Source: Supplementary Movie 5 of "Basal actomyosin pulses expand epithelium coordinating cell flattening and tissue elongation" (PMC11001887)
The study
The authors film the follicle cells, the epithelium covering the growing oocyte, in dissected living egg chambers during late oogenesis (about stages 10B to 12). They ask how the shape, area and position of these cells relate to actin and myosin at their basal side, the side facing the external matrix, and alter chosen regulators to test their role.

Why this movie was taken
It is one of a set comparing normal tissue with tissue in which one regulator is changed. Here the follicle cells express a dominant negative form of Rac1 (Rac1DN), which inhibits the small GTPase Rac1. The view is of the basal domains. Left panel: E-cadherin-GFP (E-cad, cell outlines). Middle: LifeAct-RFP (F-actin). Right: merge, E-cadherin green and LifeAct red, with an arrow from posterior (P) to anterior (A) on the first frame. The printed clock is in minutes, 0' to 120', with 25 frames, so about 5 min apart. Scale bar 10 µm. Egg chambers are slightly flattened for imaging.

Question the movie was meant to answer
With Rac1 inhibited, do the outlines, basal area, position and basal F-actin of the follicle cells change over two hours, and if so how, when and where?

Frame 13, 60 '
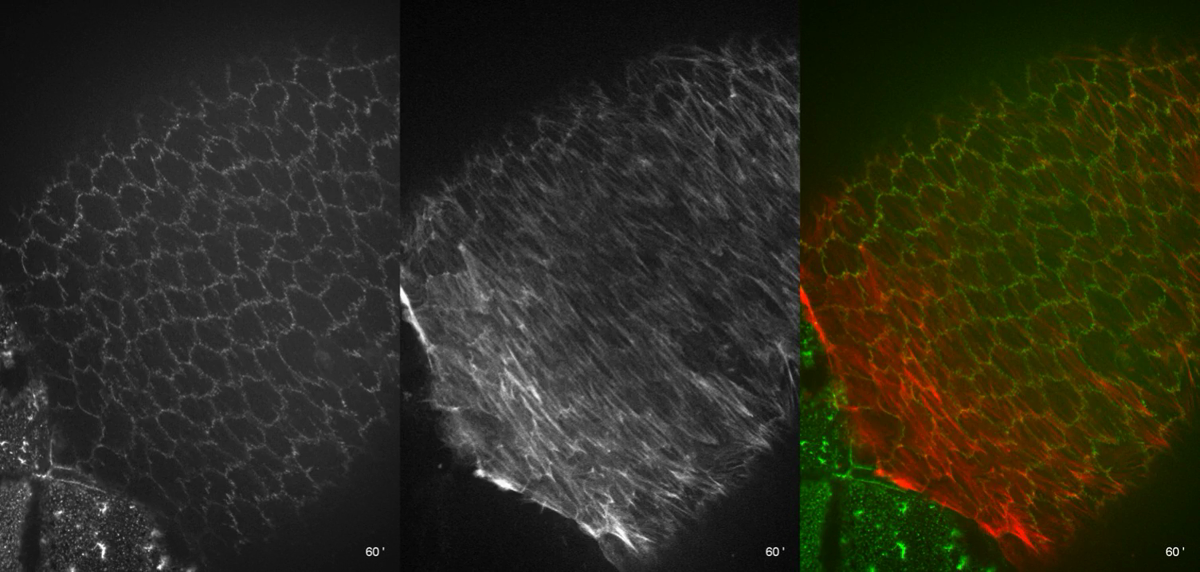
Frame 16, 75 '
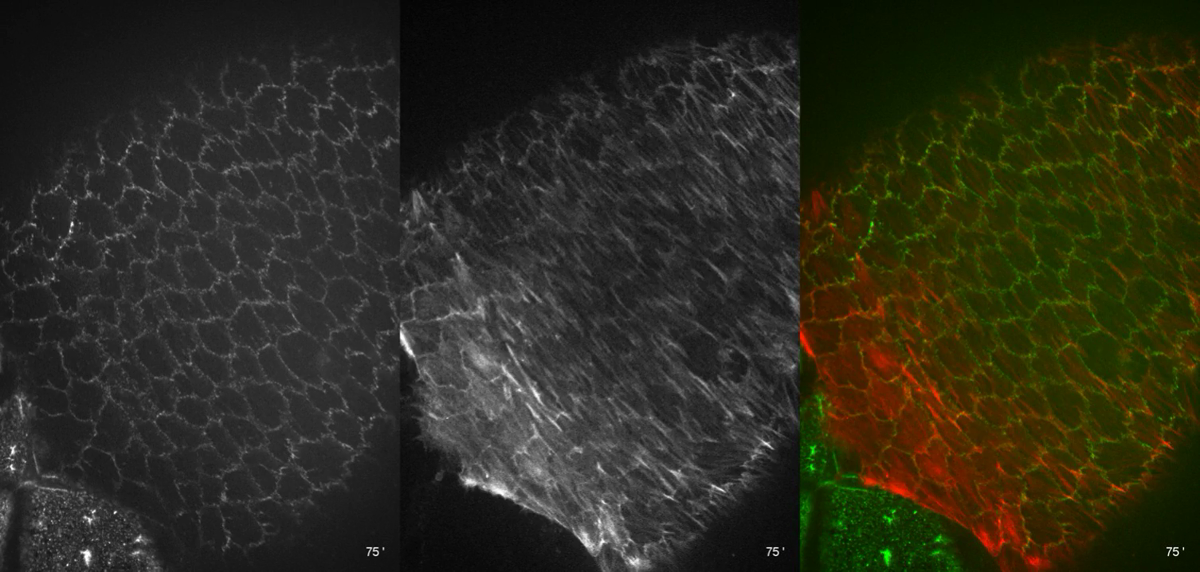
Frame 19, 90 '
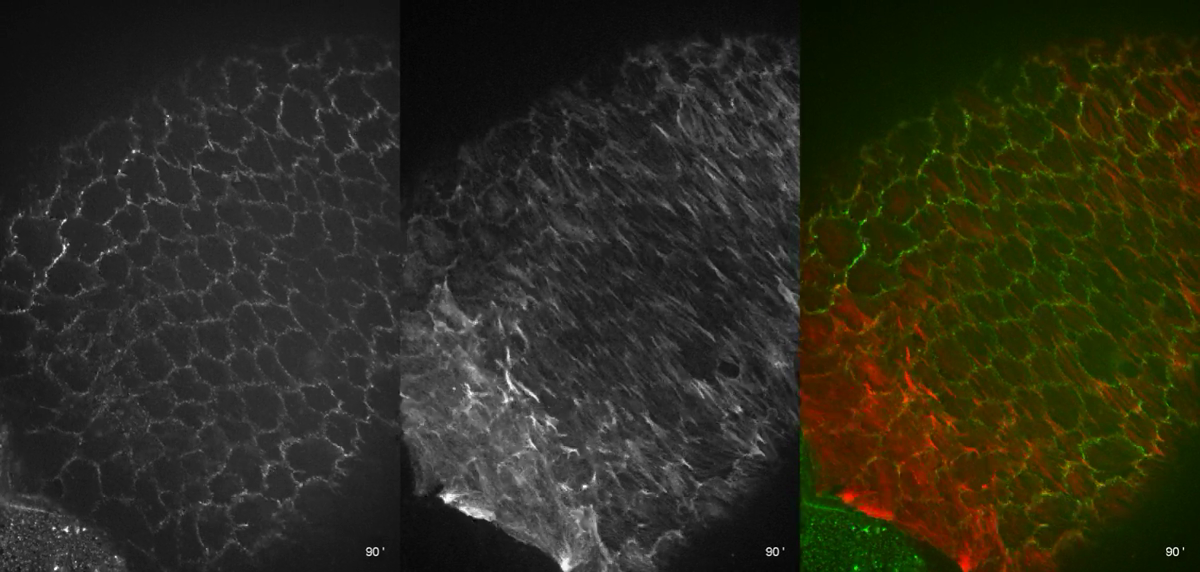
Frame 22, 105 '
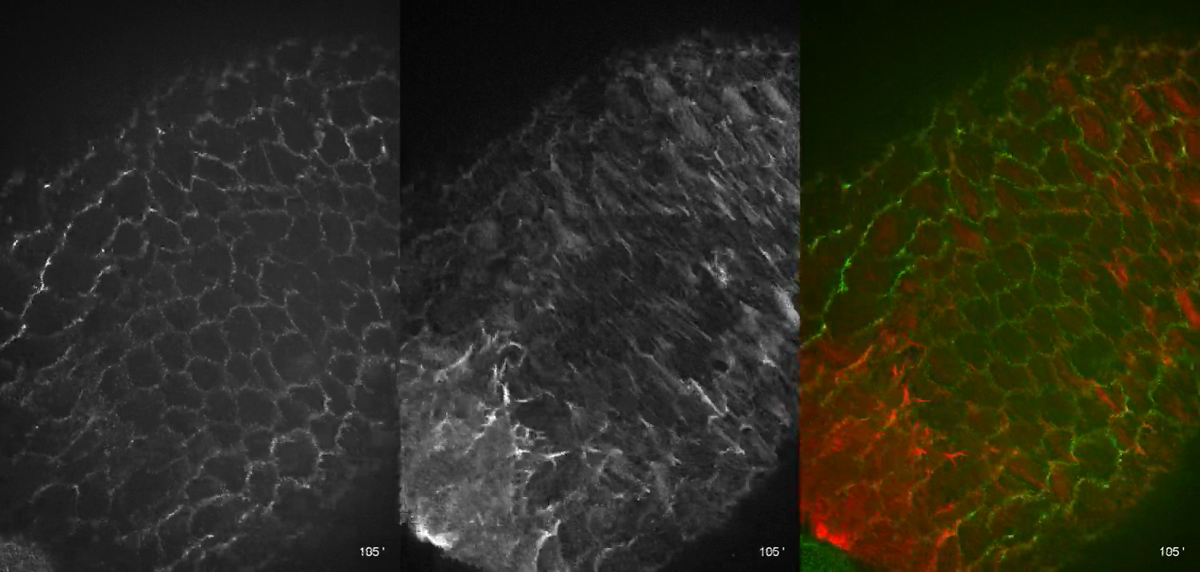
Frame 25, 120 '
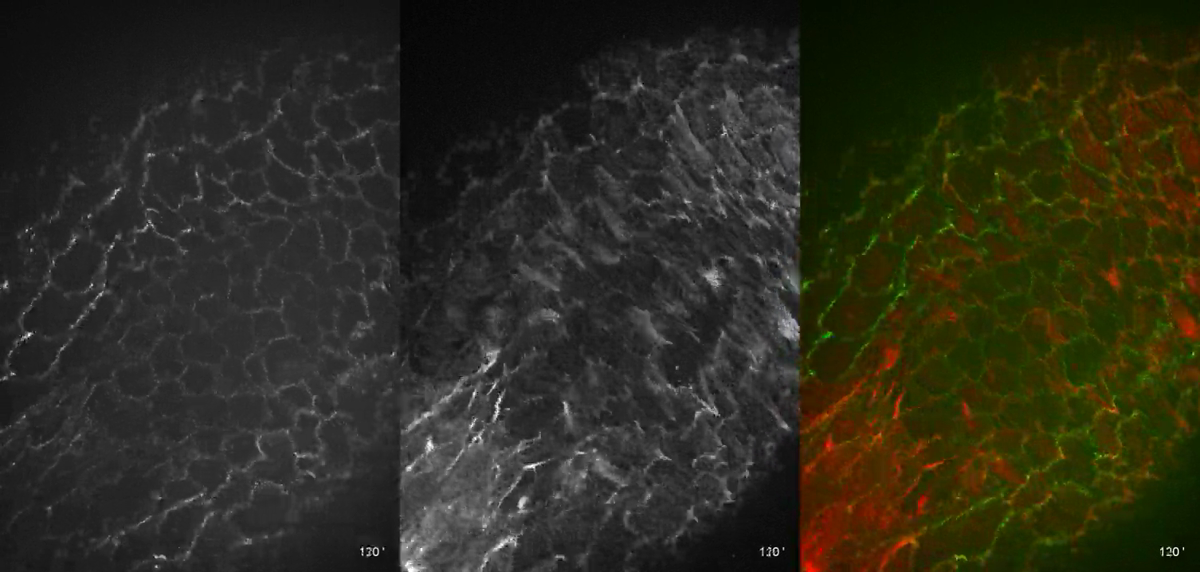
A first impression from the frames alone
Bundle loss seems to spread from the anterior and one flank toward the posterior, so Rac1DN may delay bundle loss rather than block it. Seen: anterior-flank cells lose clear transverse bundles around 75-90' and become dim and rounded. The cells just behind the bright zone fade at 95-105'. By 115-120' the central fibres are mostly gone and the posterior cells hold patchy, less regular F-actin. Established: basal bundles in this tissue are reported to restrain egg chamber shape. Inference: this order looks like a front of disassembly that had not finished when the movie ended, so the persistence of posterior bundles compared with wild type could be a delay. Softening of focus in the centre may exaggerate the fading.

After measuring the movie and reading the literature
Actin bundles break down front-first when Rac1 is blocked
In one film of a fly egg chamber with weakened Rac1, the hoop-like actin bundles under the covering cells lose their order first at the front, where the tissue is stretching lengthwise, and only later farther back; the film cannot show whether the stretch is the cause or whether the back would have followed.

First, what could not be tested: there is one Rac1DN film, of unknown side, not stage-matched to the wild type, with no z-stack and no longer recording. The cause, and the choice between delay and block, therefore stay open.

Follicle cells carry basal actin bundles running around the egg chamber. The source paper reports that wild-type posterior cells lose these while ruffling, then rebuild them, in a wave toward the anterior. The first reader saw the opposite order in Rac1DN tissue and read it as unfinished, delayed loss.

The order is seen in this film. By 95 min, 38 of 49 tracked points in the most anterior quarter had lost half their alignment, against 1 of 50 in the most posterior; by the end 48 and 7. It survives changes of filter, window, blur and threshold (rho -0.67 to -0.83), block resampling and correction for local sharpness. The anterior does not just fade: its actin turns lengthwise. Dimming over time cannot be read, since the frames look histogram-normalised. One-flank spread was not supported, and the late posterior decline is no larger than blur or noise produces.

None of four comparison films shows this order in alignment. But wild type gave no clear order either: a posterior-first front appears only in fixed-position brightness, not in tracked brightness (rho -0.06). I therefore claim an anterior-first order here, not a proven reversal.

Anterior tissue lengthens at the same time (1.36-fold against 1.00), with stretch and loss within about 5 min at 82 points. Stretch by the growing oocyte is my preferred cause, about 45%, as inference: position and stretch are confounded, and with position held constant stretch retains only -0.21. The authors anticipate that growth tension destroys old fibres without ruffling, yet label the Rac1-inhibited wave normal and omit Rac1DN from their F-actin plot; the other Rac1DN figures I opened show cell or oocyte shape or simulations.

Delay is partly supported: loss is later than in the wild-type film and flattening is slowed, but a simple delay should keep the posterior-first order. The nearest paper reports anterior-to-posterior filament disintegration in dorsal wild-type tissue, so the direction may be ordinary. I score it a new case of a known kind.

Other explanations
1. Normal dorsal-anterior programme, about 30%. For: fixed wild type is reported to lose basal filaments from dorsal centripetal cells (S10b) toward posterior cells (S11). Against: the WT LifeAct film has no AP order in alignment loss (rho 0.01, bootstrap -0.18 to 0.27), but the side viewed in each film is unknown, so this is weak.
2. Delay of the normal wave (first reader), about 20%. For: loss is later than in the WT film (WT thirds 65-75'); by 95' WT has lost 41 of 45 anterior and 37 of 46 posterior points against 38 of 49 and 1 of 50 here; Rac1DN flattening is delayed but eventual; late posterior cells show broad per-cell patches. Against: a simple delay of the reported P-to-A wave predicts the opposite order; time zero is not stage-matched; the posterior decline is within the blur/noise range.
3. Focus, bleaching or scaling, about 5% for the order: E-cad sharpness control leaves -0.78 and blur never flips sign. It may explain the late posterior decline.
4. Uneven Rac1DN strength: the paper mentions genetic escapers; untestable here.

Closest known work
Nearest: PMC6852995 (opened by passages). Same: wild-type basal filament condensation then disintegration starts in dorsal anterior (centripetal) cells at S10b and spreads to posterior cells in S11. Differs: fixed tissue, ascribed to bioelectric gradients, no Rac1, strain or lengthwise reorientation. Left as new: a live, tracked anterior-first order in one Rac1DN chamber, coinciding with AP stretch and ending lengthwise.
PMC11001887 (source, opened): anticipates tension destroying DV fibres without ruffling; gives no such order for Rac1DN.
PMC7174421 (opened, only title and abstract passages returned): Cdc42 and the supracellular DV network; no late loss front in those passages.
PMC7703951 (not opened; abstract opening): anterior-first flattening over nurse cells; different cells.

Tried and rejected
Absolute fading: rejected, frames look histogram-normalised. Blur, noise or focus as the cause of the order: rejected, not rejected for the late posterior decline. Stretch as a position-independent cause: weak. One-flank spread: unsupported. WT as a posterior-first positive control: fixed-position brightness shows a posterior-first front, but tracked alignment (rho 0.01) and tracked relative brightness (rho -0.06) do not. Relative brightness as a Rac1DN-specific sign: rejected, as rho is -0.47 in Rac1DN but also -0.47 in Rho1DN and -0.52 in PaxOE. The alignment method's positive control for the opposite order is Rho1DN (+0.29 per point, but block bootstrap -0.07 to 0.55) and Talin RNAi (bootstrap 0.09 to 0.39).

